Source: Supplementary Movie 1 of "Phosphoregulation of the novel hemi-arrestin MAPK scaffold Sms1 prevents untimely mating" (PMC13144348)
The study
The authors examine Sms1, a protein of the pheromone-MAPK signalling pathway used in fission yeast (Schizosaccharomyces pombe) mating, and ask what its phosphorylation does.

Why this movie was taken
It compares normal Sms1 with Sms1-22A, in which 22 serines and threonines followed by a proline are changed to alanine so that they cannot be phosphorylated. Cells are h- (M type) and lack Sxa2, the protease that degrades P-factor; they were treated with 10 nM synthetic P-factor pheromone for 60 min. The grey signal is Sms1 tagged with sfGFP, expressed from its own locus as the only copy. Top row: three fields labelled Sms1 wt; bottom row: three fields labelled Sms1-22A. Yellow (top) and cyan (bottom) arrowheads were added by the authors; in the matching figure, arrowheads mark polarity patches. The printed clock runs from 00:00 to 24:45 min:sec over 34 frames, about 45 s apart. No scale bar is visible, and display contrast may differ between rows.

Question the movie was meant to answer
Where is Sms1 in the cell, and how does its distribution behave over time in the normal and the mutant version?

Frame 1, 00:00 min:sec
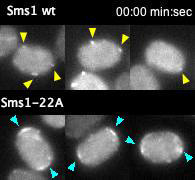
These are M-type fission yeast cells responding to a mating signal. In this species, P-factor is sensed by the receptor Mam2, which acts through a G protein, Ras1 and the kinases Byr2, Byr1 and Spk1, the last being the MAPK. Because these cells lack Sxa2, they cannot destroy the P-factor, so exposure should stay steady and uniform, with no partner to mark a direction. From other work, cells at modest pheromone levels explore: patches of active Cdc42 and signalling proteins assemble and disassemble around the cortex until a strong local signal stabilises one. Serine/threonine-proline sites are the kind that MAPKs and CDKs phosphorylate, so Sms1-22A tests whether phosphorylation there controls how Sms1 joins or leaves the cortex, possibly as feedback.

After an hour in pheromone, much of the Sms1 in both strains is spread through the cell interior. Wild-type Sms1 also gathers in small cortical foci, up to three per marked cell and some on the flanks, as expected of exploratory patches. Sms1-22A instead occupies broader crescents at both poles, suggesting that the unphosphorylatable protein is retained over a wider cortical zone. Brightness cannot be compared safely between rows, and one frame cannot show how long any patch lasts.

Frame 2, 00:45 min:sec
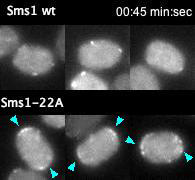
Most cortical sites keep their Sms1 over these 45 s, so a patch can outlast one interval even while the protein within it probably exchanges with the cytosolic pool. In the middle wild-type cell, both foci stay in place, as do the two in its bright neighbour. The left cell keeps its strong focus on the lower flank and a weak one near the pole, while its upper focus weakens almost to background at the same spot. That could be a patch starting to disassemble, as exploration predicts, but it was already faint, and a small focal shift could also dim it.

Sms1-22A still occupies both poles of all three cells, but within these zones its distribution changes. In the right-hand cell, the polar signal now resolves into several puncta along each curved end, so the broad "crescents" may be clusters of smaller assemblies. The mutant protein thus seems to redistribute locally without leaving the poles, though one interval cannot establish how stable those zones are.

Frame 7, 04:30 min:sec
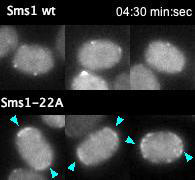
Wild-type Sms1 patches are now turning over within minutes, as expected of cells exploring without a directional cue. In the left cell, Sms1 leaves the weak site near one pole. A new focus forms near the opposite end at about 02:15, strengthens by 03:00 and persists, while the lower-flank focus lasts throughout. The right cell gains a flank focus at 03:45 as its polar one fades, and the bright neighbour loses one of its two foci. Appearance at separate sites suggests new assembly rather than sliding, probably through local positive feedback drawing on a shared cytosolic pool. The middle cell keeps both foci, so lifetimes vary. Weak signal flickers along the left cell's upper shoulder, marked at 01:30, without building a strong patch.

Sms1-22A mostly keeps to the same polar zones, although puncta within them flicker and some ends dim. It is not confined to the marked poles: in the right cell, a discrete focus forms on one shoulder at 02:15, strengthens by 03:00 and is still there at 04:30. Long residence at the poles fits a role for phosphorylation in releasing Sms1 from the cortex, but altered polarity upstream could also explain it.

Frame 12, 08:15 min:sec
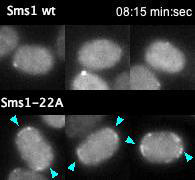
Wild-type cells are now dismantling patches that had lasted since the movie began. In the middle cell, both Sms1 foci weaken by 05:15 and are essentially gone by 06:00, with no clear replacement by 08:15, so a patch can hold for over four minutes and then collapse within about 90 s. The left cell loses its lower-flank focus over the same period, while its polar focus dims and then recovers at the same site, so weakening does not always end in disassembly. The right cell, by contrast, holds its new flank focus to 08:15, and its neighbour builds a focus that appears at about 06:00 and is clear by 07:30. Because these foci persist or grow, and the bright neighbour keeps its intense patch, bleaching or a general focus shift is unlikely to explain the losses. Each cell probably times its patches independently, through local feedback.

Sms1-22A stays at both poles in all three cells. In the left cell, the broad crescent at one end narrows to a punctum near the tip, present from 06:00, while the opposite end regains signal. The right cell keeps its shoulder focus throughout. Some individual mutant assemblies thus also last for minutes, which strengthens the case for impaired release but does not rule out altered polarity upstream.

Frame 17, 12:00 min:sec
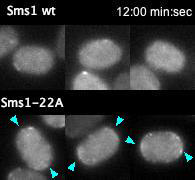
Wild-type cells are now in a phase with few strong patches, while weak new sites form. The right cell loses its flank focus by 09:00 and its neighbour's focus goes between 09:00 and 09:45. In the left cell, Sms1 shifts rather than simply fading: the polar focus weakens from 09:00, and from 10:30 a second focus grows beside it, about one seventh of a cell length further toward the flank, until it is the stronger of the two. Sliding along the cortex or assembly next to a decaying patch could produce this. The middle cell, patchless since about 06:00, shows a weak focus on its upper flank from 10:30 that persists to 12:00, away from its old sites, so it is probably starting a new patch. The bright neighbour's patch stays put but shrinks to about half its area, so it is probably losing protein, although its clipped peak hides how much.

Sms1-22A also thins at some poles. The right cell keeps a strong punctum at one end and its shoulder focus while the opposite crescent weakens, and the middle cell's upper end fades. Unphosphorylatable Sms1 can therefore still leave the cortex, so phosphorylation cannot be the only release route, unless focus drift explains the dimming.

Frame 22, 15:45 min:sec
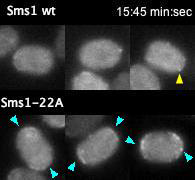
Wild-type cells end one round of patches and begin another. In the left cell, the focus beside the old polar site strengthens by 12:45 while the old site fades, then is lost between 14:15 and 15:00, and a weak spot appears elsewhere on the same end. Over those same 45 s the bright neighbour's patch, present since the start, collapses to a faint trace, so even a strong patch can fail abruptly. In the middle cell, Sms1 leaves the upper flank after 14:15 and concentrates near one pole by 15:45, at the site of its original polar patch. The right cell likewise regains a polar focus where its first one sat. Exploration here thus reuses some sites, perhaps because polarity factors or membrane traffic persist there. Competition for a shared pool could explain the middle cell's switch, though nothing here tests that. A small focal shift could contribute to the near-simultaneous losses, but it would not readily explain the new foci.

Sms1-22A comes and goes at the poles too. The right cell has crescents at both ends at 12:45, thins at one end and refills it by 15:45, while its shoulder focus, about ten minutes old, disappears. The middle cell's lower end strengthens to about 15:00, and the left cell's upper punctum gives way to a dim cap. Recovery argues against bleaching as the main cause of the earlier dimming.

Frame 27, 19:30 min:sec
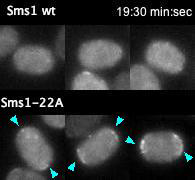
Wild-type cells keep cycling through short-lived patches without committing to a site. The middle cell loses its polar focus gradually, from 16:30 to a faint trace by 19:30, unlike the abrupt collapses seen earlier. The right cell's polar focus dips at 16:30, recovers by 17:15 and is weak again by 19:30. Alongside it, a faint focus reappears from about 16:30 where its earlier flank patch had been, and is marked at 18:45. Two sites occupied together suggest that competition for Sms1 is not strictly winner-takes-all in this cell. The bright neighbour rebuilds gradually, from a trace at 16:30 to a clear focus by 18:45, slightly to one side of the collapsed patch, so its machinery could still assemble one.

Sms1-22A now accumulates at both ends of the right cell, becoming more prominent over the interior than before. One shoulder of an end carries a very bright punctum from 17:15, and the opposite crescent strengthens by 19:30. Because the interior is slowly dimming meanwhile, bleaching cannot explain this gain. The left cell's lower cap returns, and the middle cell shows a flank spot in one frame, too brief to call a patch. Mutant Sms1 still exchanges, but can build up at the poles without a compact wild-type-like patch forming.

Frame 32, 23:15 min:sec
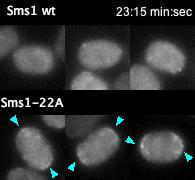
Wild-type cells are still exploring, each building or dismantling patches on its own schedule. The bright neighbour's second patch peaks at about 20:15, weakens through 21:45 and is gone by 22:30. It was distinct for only about four minutes, whereas this cell's first patch lasted at least fourteen, so a cell-wide trait such as more Sms1 cannot alone set patch lifetime. As that patch fades, the middle cell, nearly patchless at 19:30, starts a focus on the shoulder of one end by 21:45 and sharpens it by 23:15. The right cell regains a small focus at the polar site it has used before, while the left cell keeps its Sms1 in the interior. These appearances argue against bleaching or focus drift as the cause of the loss.

Sms1-22A in the right cell fills both polar crescents at 21:00 and thins somewhat by 23:15, but puncta remain at both ends throughout. The middle cell's lower end brightens to 21:45 and keeps its puncta, as does its upper end, and the left cell's lower cap stays, strongest at 21:45. The mutant thus still exchanges, but within zones that do not empty.

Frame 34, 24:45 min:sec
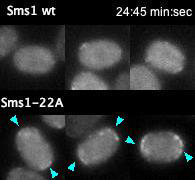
Wild-type cells end the movie still exploring, with Sms1 mostly in the interior and no stable site chosen. The middle cell's shoulder focus, which the authors marked at 21:45, is compact at 23:15 and 24:00, then spreads along the cortex by 24:45 without losing signal, so this patch is enlarging or breaking into smaller assemblies rather than failing. The right cell's polar focus dims slightly but remains. In the last frame the bright neighbour gains a spot at the end where its second focus had been at the start, probably a new patch, though one frame cannot show that it lasts. The left cell forms no clear replacement.

Sms1-22A still decorates both ends of the right cell, and the brightest punctum is now on the shoulder of one end instead of at the opposite pole. The middle cell refills its upper end with several separate puncta by 24:45, whereas the left cell's polar puncta brighten at 24:00 and then dim. The mutant can therefore bind and leave, but persists or recurs across broad poles carrying several puncta at once. Phosphorylation probably helps confine Sms1 and clear it from the cortex; whether it acts directly on Sms1's binding or through feedback on polarity, localisation alone cannot say.

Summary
In M cells, P-factor sensed by Mam2 (PMC6342294) activates Ras1 and the Byr2-Byr1-Spk1 MAPK cascade (PMC13108886). In other work, fission yeast seek a partner with cortical polarity patches that disappear and reappear elsewhere until one is stabilised (PMC6070293). Wild-type Sms1 behaves in this way here: most is in the interior, and a small fraction joins discrete foci at poles or flanks.

In the marked cells these foci last about three to eight minutes. The left cell builds one at 02:15 that gives way to an adjacent site from 10:30, lost by 15:00. The middle cell's two foci collapse between 04:30 and 06:00; it later uses a flank, its old pole, then a shoulder. The bright neighbour's patch holds at least 14 minutes, collapses by 15:00, is rebuilt by 18:45 and is gone by 22:30. No cell settles on a site by 24:45.

Sms1-22A occupies broad zones at both poles, each carrying several puncta. They thin and refill, but some sites within them stay occupied for ten minutes or more, and the right cell gains polar signal from 15:45 although the interior is dimming. Phosphorylation therefore probably helps confine Sms1 and clear it from the cortex, but cannot be its only release route.

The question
Wild-type Sms1 is mainly in the cell interior, plus a few compact cortical foci that appear, persist for minutes and vanish (00:00, 04:30, 12:00, 19:30), sometimes returning to a site used before (15:45). Sms1-22A is also in the interior, but its cortical fraction spreads over both poles at once and stays longer. Judged by the same contrast threshold, the longest-occupied site in a marked cell is about 8 minutes for wild type, against more than 15 in each mutant cell, though crowded puncta may inflate the mutant figure.

The movie answers clearly that the two patterns differ in these cells, and supports longer residence of the mutant. Six marked cells, 45 s intervals, possible contrast differences and a fall of roughly 30% in interior signal in both rows, probably bleaching, prevent reliable amounts or mean lifetimes. It does not show whether lost phosphorylation acts on Sms1's binding directly or through altered polarity signalling.

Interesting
1. Wild-type patches reuse sites: the middle cell's pole at 00:00 and 15:45, the right cell's pole at 00:00, 15:45 and 22:30 and its flank at 03:45 and 16:30. The bright neighbour rebuilds slightly beside its lost patch. Leftover polarity protein or a local landmark may bias reassembly. The recurrence is fairly certain, the cause speculative. Mapping successive patches with a Cdc42-GTP reporter in many cells would test it.

2. Both Sms1-22A poles are often occupied together, whereas wild-type foci also use flanks. The mutant may follow growth-pole landmarks of vegetative cells, although the right cell also held a shoulder focus from 02:15 to 12:45, so it is not strictly polar. Imaging with Tea1 or active Cdc42, and in tea1Δ cells, would test this.

3. Slow clearance may matter after fusion. In the paper's companion movie, wild-type Sms1 leaves the fusion site within about 10 minutes, while Sms1-22A clears only by about 25 minutes and then reappears where the zygote touches a third cell. That is one example of each. FRAP would measure exchange, and subsets of the 22 sites could show which ones matter.

